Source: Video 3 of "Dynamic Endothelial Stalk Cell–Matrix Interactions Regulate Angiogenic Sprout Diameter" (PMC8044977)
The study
The authors grow human umbilical vein endothelial cells (HUVECs) as a parent vessel lining a 300 µm channel in a collagen gel inside a microfluidic device. A chemoattractant gradient draws multicellular sprouts, with leading tip cells and trailing stalk cells, out of the vessel into the gel. They study how soluble cues, the matrix and the cells' own machinery relate to sprout shape.

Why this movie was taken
It is one of the drug tests of the role of microtubules. Sprouts grew for 48 h in 3 mg/ml collagen with 250 nM S1P (chemoattractant) and 25 ng/ml PMA (promotes proliferation). Podophyllotoxin (100 nM), which prevents microtubule assembly, was first added when imaging began. Single greyscale panel, apparently transmitted light (not stated for this movie), with no fluorescent marker visible. 37 frames; the printed clock runs from 0 to 720 min, which works out to about 20 min per frame. Scale bar 50 µm. Structures are not labelled in the frames.

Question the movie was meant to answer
What happens, if anything, to the form and organisation of an existing endothelial sprout after podophyllotoxin is added, and when?

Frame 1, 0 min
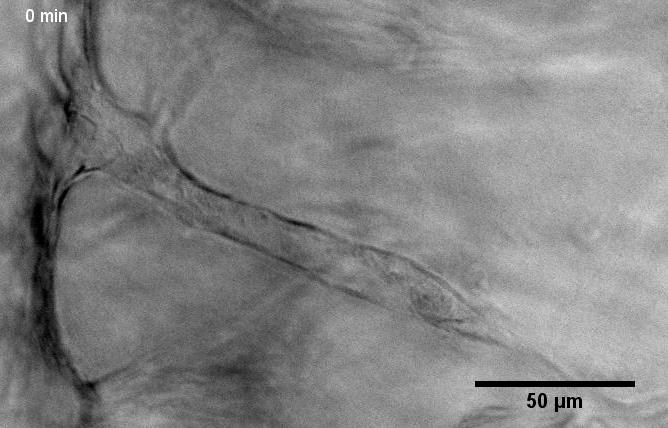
The endothelial cells here have built a multicellular sprout from the parent vessel, whose wall runs along the left edge. The sprout has a broad, branched-looking base and a stalk roughly 11–15 µm wide, and it narrows more than 100 µm out into a fine process that reaches further into the collagen. The oval, granular body just behind that taper is probably the nucleus of the leading cell. The stalk's paired smooth edges and pale interior would fit a lumen, but transmitted light cannot confirm one or show the cell borders.

In such sprouts, the tip cell follows S1P with actin-driven protrusions, grips collagen through integrins and opens a path with matrix proteases. Stalk cells follow, stay joined to one another and add length. Microtubules are thought to stiffen long protrusions, carry membrane and proteases forward, and restrain contractility by holding the RhoA activator GEF-H1 inactive. Podophyllotoxin binds tubulin and blocks assembly, so as dynamic microtubules shrink they are not replaced. The experiment asks whether an established sprout needs them to keep its shape and cohesion.

The drug has only just been added, so this is effectively the baseline: an elongated, polarised, continuous sprout still connected to its parent vessel.

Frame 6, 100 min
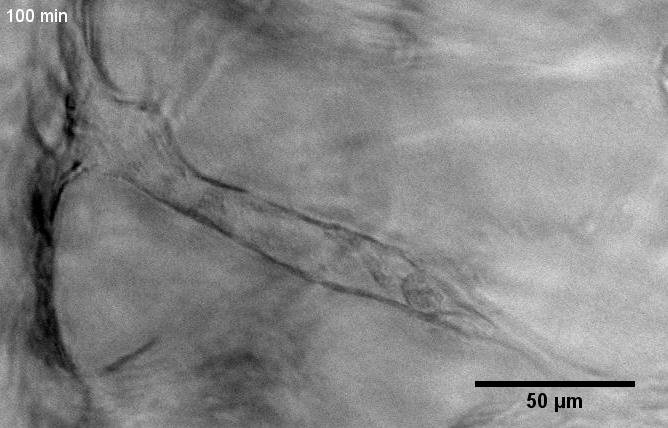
The sprout has kept its elongated, continuous form through the first 100 min of podophyllotoxin, but its stalk is already swelling. The stalk stays joined to the parent vessel, the leading cell still holds its fine process far out in the collagen, and the probable tip nucleus stays about 114 µm from the base, so there is no sign of collapse or retraction. The nucleus looks rounder, and the mid-stalk widens by some 3–4 µm, from about 14 to 17 µm, with its lower edge bowed outward. This could be an early sign of microtubule loss, with less support holding the cells extended and GEF-H1 release raising actomyosin tension along them. Cell swelling or a filling lumen could also widen the stalk, and a focus change could add to the apparent width.

Further along the parent vessel, a thin process or strained collagen strand sharpens and then appears separated from the wall by 80–100 min. A process pulling free would fit rising contractility, but the link may simply have left focus. Integrin anchorage, cell–cell junctions and actin, perhaps with surviving stable microtubules, are probably enough to hold the sprout for now.

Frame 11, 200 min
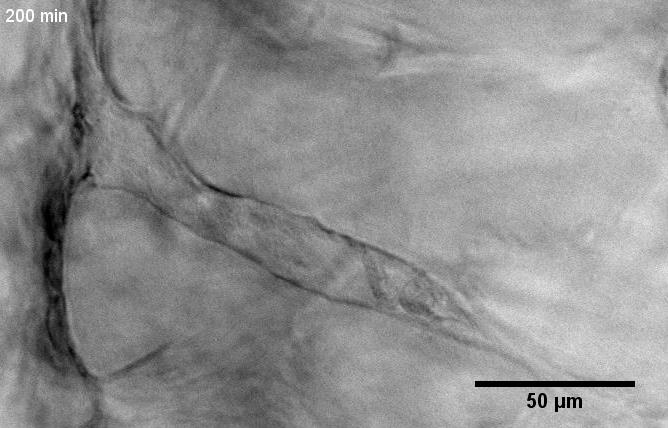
The sprout is thickening further and pulling slightly shorter, while staying one continuous structure. Over these 100 min the mid-stalk widens from about 17 to 19 µm, and the bulky base loses its angular shoulder. The parent wall advances some 3–4 µm toward the gel while the probable tip nucleus barely moves, so the distance between base and nucleus dips by about 3 µm. The collagen beyond the tip stays almost still, which argues against simple sample drift. A firmly anchored tip plus rising actomyosin tension, as expected if GEF-H1 is being released, would pull vessel and tip closer and let the stalk bulge, although the parent vessel could also be pushing outward on its own.

Granular cytoplasm now fills much of the mid-stalk, weakening the lumen reading there. It ends near an oblique band, perhaps a cell border or fold, with a pale pocket beyond. The leading cell's distal process looks fainter, but focus could explain this, so retraction is not established.

The strand beside the parent wall again meets it from about 160 min, so its earlier apparent separation was probably focus rather than detachment.

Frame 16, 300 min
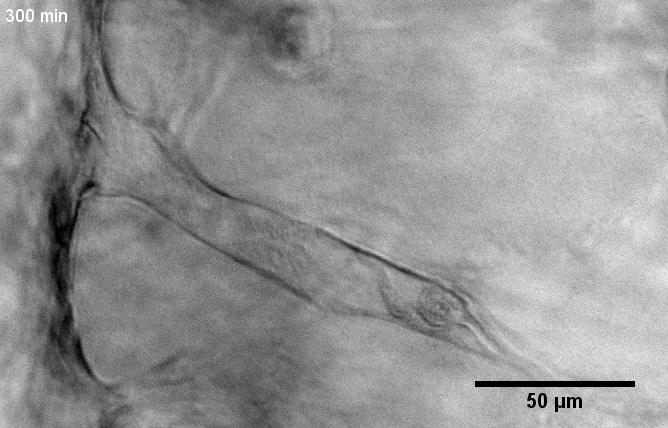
A neighbouring endothelial structure, probably the tip of another sprout slightly out of focus above this one, appears to be pulling back. At 200 min it is drawn out, with faint tapered processes. By 220–240 min it has a rounded outline, and by 300 min it is a compact body some 30 µm closer to the parent vessel. Lost microtubule support plus RhoA-driven contraction could do this, though a loose cell migrating toward the vessel would look similar.

The main sprout resists so far. Its leading cell turns blunter, with a steeper shoulder and a rounder, clearer nucleus, which probably means it is less stretched, but fine processes still reach into the collagen and presumably hold it through integrins. The stalk stays about 20 µm wide and its outline smooths.

The slight shortening does not continue. Wall, base and probable tip nucleus all shift outward by about 2–6 µm, and the base-to-nucleus distance returns to about 114 µm. The collagen beyond the tip moves about 1 µm the opposite way, toward the vessel, so the sample is not simply drifting. The gel ahead of the sprout is being drawn closer to the vessel, as traction from a gripping tip and a contractile sprout would do.

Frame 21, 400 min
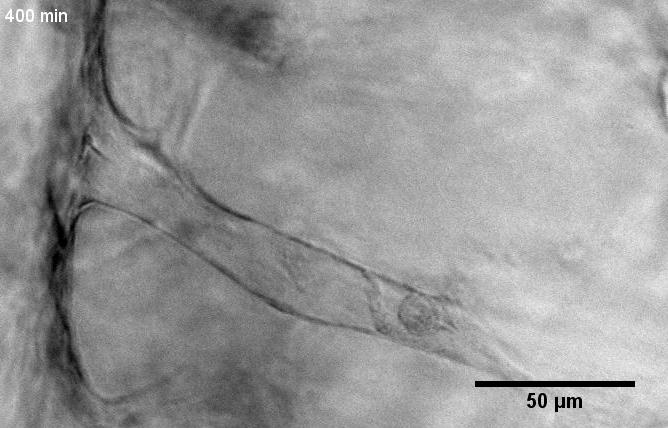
The sprout begins a modest, probably real shortening here, starting around 340–360 min. From 300 to 340 min the distance from base to leading nucleus barely changes; it then falls by about 5 µm, about half of it in the last 20 min. The parent wall mainly slides along its own length, so that drift does not explain it. The probable tip nucleus recedes slightly more than the oblique band behind it, so the leading cell seems to move most.

Its crisp distal strands also weaken into fainter processes that still reach into the collagen. Together these suggest weakening anchorage under continued actomyosin tension, with too few microtubules left to brace the protrusion, although a focus change could explain the fading. The stalk stays continuous and about 20 µm wide, consistent with intact cell–cell adhesion.

A notch in the upper base edge at 340–360 min smooths out again, so it is not lasting damage. The out-of-focus neighbour loses its compact outline and blurs toward the vessel, which makes its earlier rounding less certain as a fixed endpoint.

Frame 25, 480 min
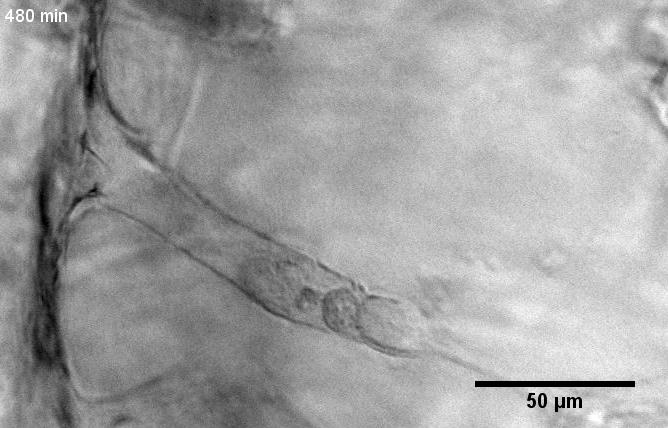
The leading cell is losing its form as a tip: its probable nucleus slides rearward, and its tapered front swells into a clear, rounded bulge. The base-to-nucleus distance falls from about 109 to 86 µm, most of it in one abrupt step of some 15 µm between 420 and 440 min. The front still tapers then. A faint dome is forming ahead of the nucleus by 460 min, and by 480 min it is a smooth, pale, nearly organelle-free bulge about 20 µm long, with a fine strand beyond it, probably a retraction fibre still adhering to collagen. The nucleus therefore moves before the front rounds, so this is more than simple shortening.

Without enough microtubules to position the nucleus and brace the protrusion, actomyosin contraction, probably RhoA-driven, could pull the nucleus and organelles back. The same pressure could push clear cytoplasm into a large bleb-like front where membrane is weakly held by the cortex.

The nucleus reaches the oblique band at 420 min, and by 440 min the band is gone, with a small granular body behind the nucleus. That makes a fixed cell border less likely. Granular material crowds the stalk behind, possibly a second cell body. The stalk remains continuous, and a sharp fold at its lower base may reflect strain or focus.

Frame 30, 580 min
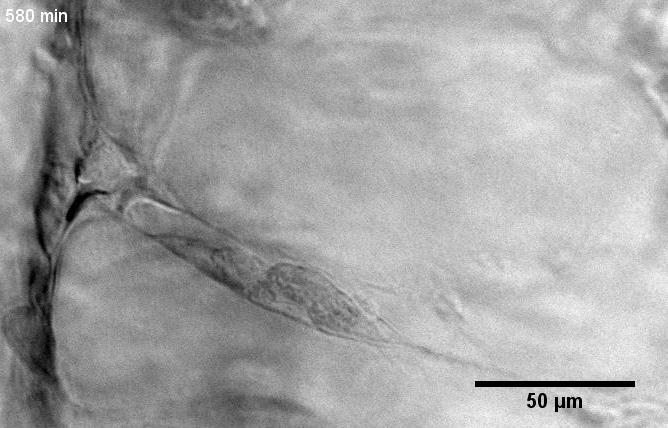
The sprout yields mechanically in this interval, although its outline still looks joined. Between 560 and 580 min the collagen ahead of the tip springs about 4 µm outward while the parent wall moves about 2 µm the other way. Gel away from the sprout moves less than 1 µm, with the wall, so this is local recoil rather than drift. Tension between vessel and anchored tip has probably dropped suddenly.

The site that gives way is probably near the base. From 540 min the base draws into a compact triangle and the proximal stalk narrows from about 17 to 13 µm. A pale pocket with a sharp, curved end opens there by 560 min and lengthens by 580 min. It could be a rear-facing bleb, a closed-off lumen segment, or cells pulling apart. Two granular bodies, probably separate cells, lie closely packed further out.

At the front, the leading cell's clear bulge remains 17–19 µm across at 500–520 min, flattens by 540 min and is gone by 560 min, when granular cytoplasm occupies the front. A large bleb fits. Microtubule-depolymerising drugs make cultured endothelial cells bleb through GEF-H1, Rho and ROCK, but those blebs expand in about 30 s and retract in about 2 min (PMC7339229), so this is a longer-lived or repeated bulge. The front tapers again by 560–580 min along the strand that persisted throughout.

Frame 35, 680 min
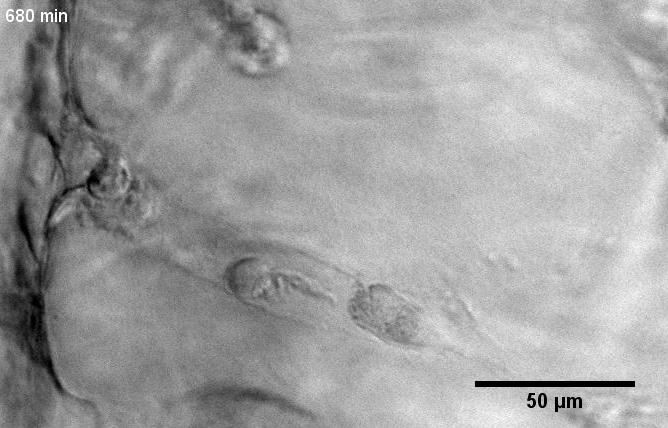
The sprout breaks up into separate cell masses, its sharpest change of shape so far. At 580 min its outlines still bridge to the base; at 600 min the cells round up within the stalk, and by 620 min the proximal granular mass has probably recoiled some 15 µm to sit against the base. The gap beyond it is only about 10–15 µm then and widens to roughly 25–30 µm by 680 min, although thin links could be out of focus. The collagen ahead of the tip keeps relaxing outward by another 3 µm or so while the wall moves back about 2 µm, as expected when a contracted sprout stops pulling them together. Contractility unopposed by microtubules has probably overcome the cell–cell junctions, though no junction or myosin is visible.

The leading body moves about 20 µm outward from 600 to 680 min. The relaxing gel moves far less, so it accounts for only a small part. Distal adhesions may pull the cell forward once the rearward load is gone, or it may crawl by itself. Faint outlines around the cells may be the collagen tunnel they carved.

Smooth spheres, the main one 11–13 µm across, appear behind it from 600 min, possibly large blebs, vacuoles or dying-cell fragments. The basal mass compacts into refractile lumps from 660 min, which could be rounding, mitotic arrest or death; no marker distinguishes these.

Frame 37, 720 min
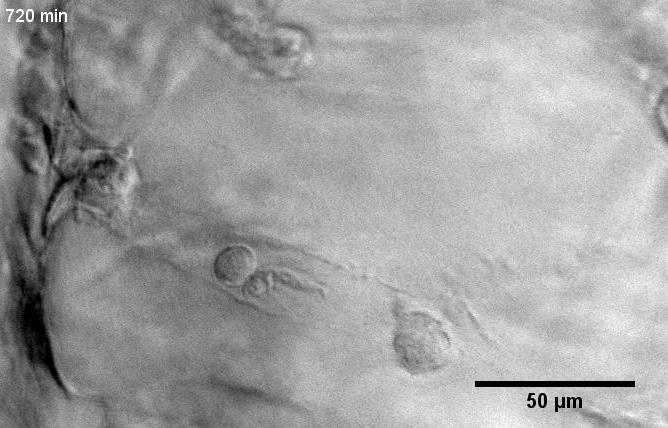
The sprout ends the movie as separate pieces, with its multicellular organisation lost. The leading cell moves about 14 µm further outward but gives up its polarised shape: it is still oval with a faint front taper at 700 min, and by 720 min it is a granular ball about 17–18 µm across, lying beside the old strands with a small tuft behind. The collagen around its path hardly moves, so relaxing gel is not carrying it. Losing its taper as it travels also weakens the idea that distal adhesions pull it forward; rounded, contractility-driven motility fits better, although some passive slipping along a tunnel is possible.

Behind it, the domed body is again a smooth 12–13 µm sphere by 700 min, beside crumpled material. It is probably a large bleb, a rounded cell or a dying-cell fragment. Faint outlines bridge the gap, probably the empty collagen tunnel.

The basal cells draw their granular outer edge in by a few micrometres against the parent wall, as continued actomyosin contraction would. The neighbouring body extends outward by about 7 µm, so not every structure is retracting. Without an untreated control here, the link to microtubule loss remains inference.

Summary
Endothelial sprouts hold their shape through a balance: integrins grip collagen, junctions join the cells, actomyosin pulls, and microtubules are thought to brace protrusions and restrain RhoA. Here podophyllotoxin is present from the start of imaging, yet the sprout stays long and continuous for about 340 min. It is not unchanged: its mid-stalk swells from about 14 to 20 µm, half of that in the first 100 min, and the collagen beyond the tip and the parent wall come about 10 µm closer together. From 340 to 400 min the sprout shortens by about 5 µm and its distal processes fade. At 420–440 min the leading nucleus slides abruptly rearward, and by 480 min the front is a clear rounded bulge, probably a large bleb, that lasts to 520 min and is gone by 560 min. The base compacts, the proximal stalk narrows and a pale pocket opens. Between 560 and 580 min collagen and wall spring apart by about 6 µm, so tension has probably been released. By 620 min the cells have drawn apart into a basal mass and distal bodies, and by 720 min these are rounded pieces along what is probably an empty collagen tunnel. Contractility overpowering anchorage and junctions would explain this sequence. The gel recoil supports the tension; microtubules and myosin were not visualised.

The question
After podophyllotoxin is added, the established sprout first holds its length while thickening, then shortens modestly from about 340–360 min, loses its tapered leading front by 460–480 min, loses tension at 560–580 min and breaks into separate rounded cell masses around 600–620 min. The 0, 200 and 400 min frames show the continuous sprout, 580 min shows it compacted but still bridged, and 720 min shows it in pieces. The movie answers clearly what happens to this sprout's form and roughly when. It answers only partly whether microtubule loss is the cause: this is one sprout, with no tubulin label and some drift and focus change. The study's companion movies help. An untreated sprout, with twice the PMA, stays continuous for its full 480 min, and a nocodazole-treated sprout loses its link to a distal cell by about 360 min, without the same rounding. Neither is a matched vehicle control to 720 min, and late cell death could contribute to the fragmentation.

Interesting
The sprout fails late and abruptly. In cultured microvascular endothelial cells, a microtubule-depolymerising drug disrupts microtubules and contracts cells within 5 min (PMC7339229), so slow drug delivery, a lower effective dose, stable microtubules or gradual adhesion loss may explain the delay. I am confident of the delay, not its cause. Imaging labelled tubulin and acetylated tubulin, with vehicle controls, would test this.

The leading nucleus moves back before the front rounds (420–440 versus 460–480 min). Nuclear positioning may fail before distal adhesion does. I am moderately sure of the order, since the nucleus is unlabelled. Nuclear and membrane labels, with LINC-complex disruption or the ROCK inhibitor Y-27632, would help.

The collagen recoils before the cells visibly part, and the leading cell then moves outward by about 20 µm by 680 min and 14 µm more by 720 min, while rounding up. The gel ahead relaxes only about 3 µm over that time, so passive carriage explains little; amoeboid-like motility along an existing tunnel is more likely. I am confident of the recoil and the movement, unsure of the mechanism. Matrix beads, myosin inhibition and a viability dye would test it.

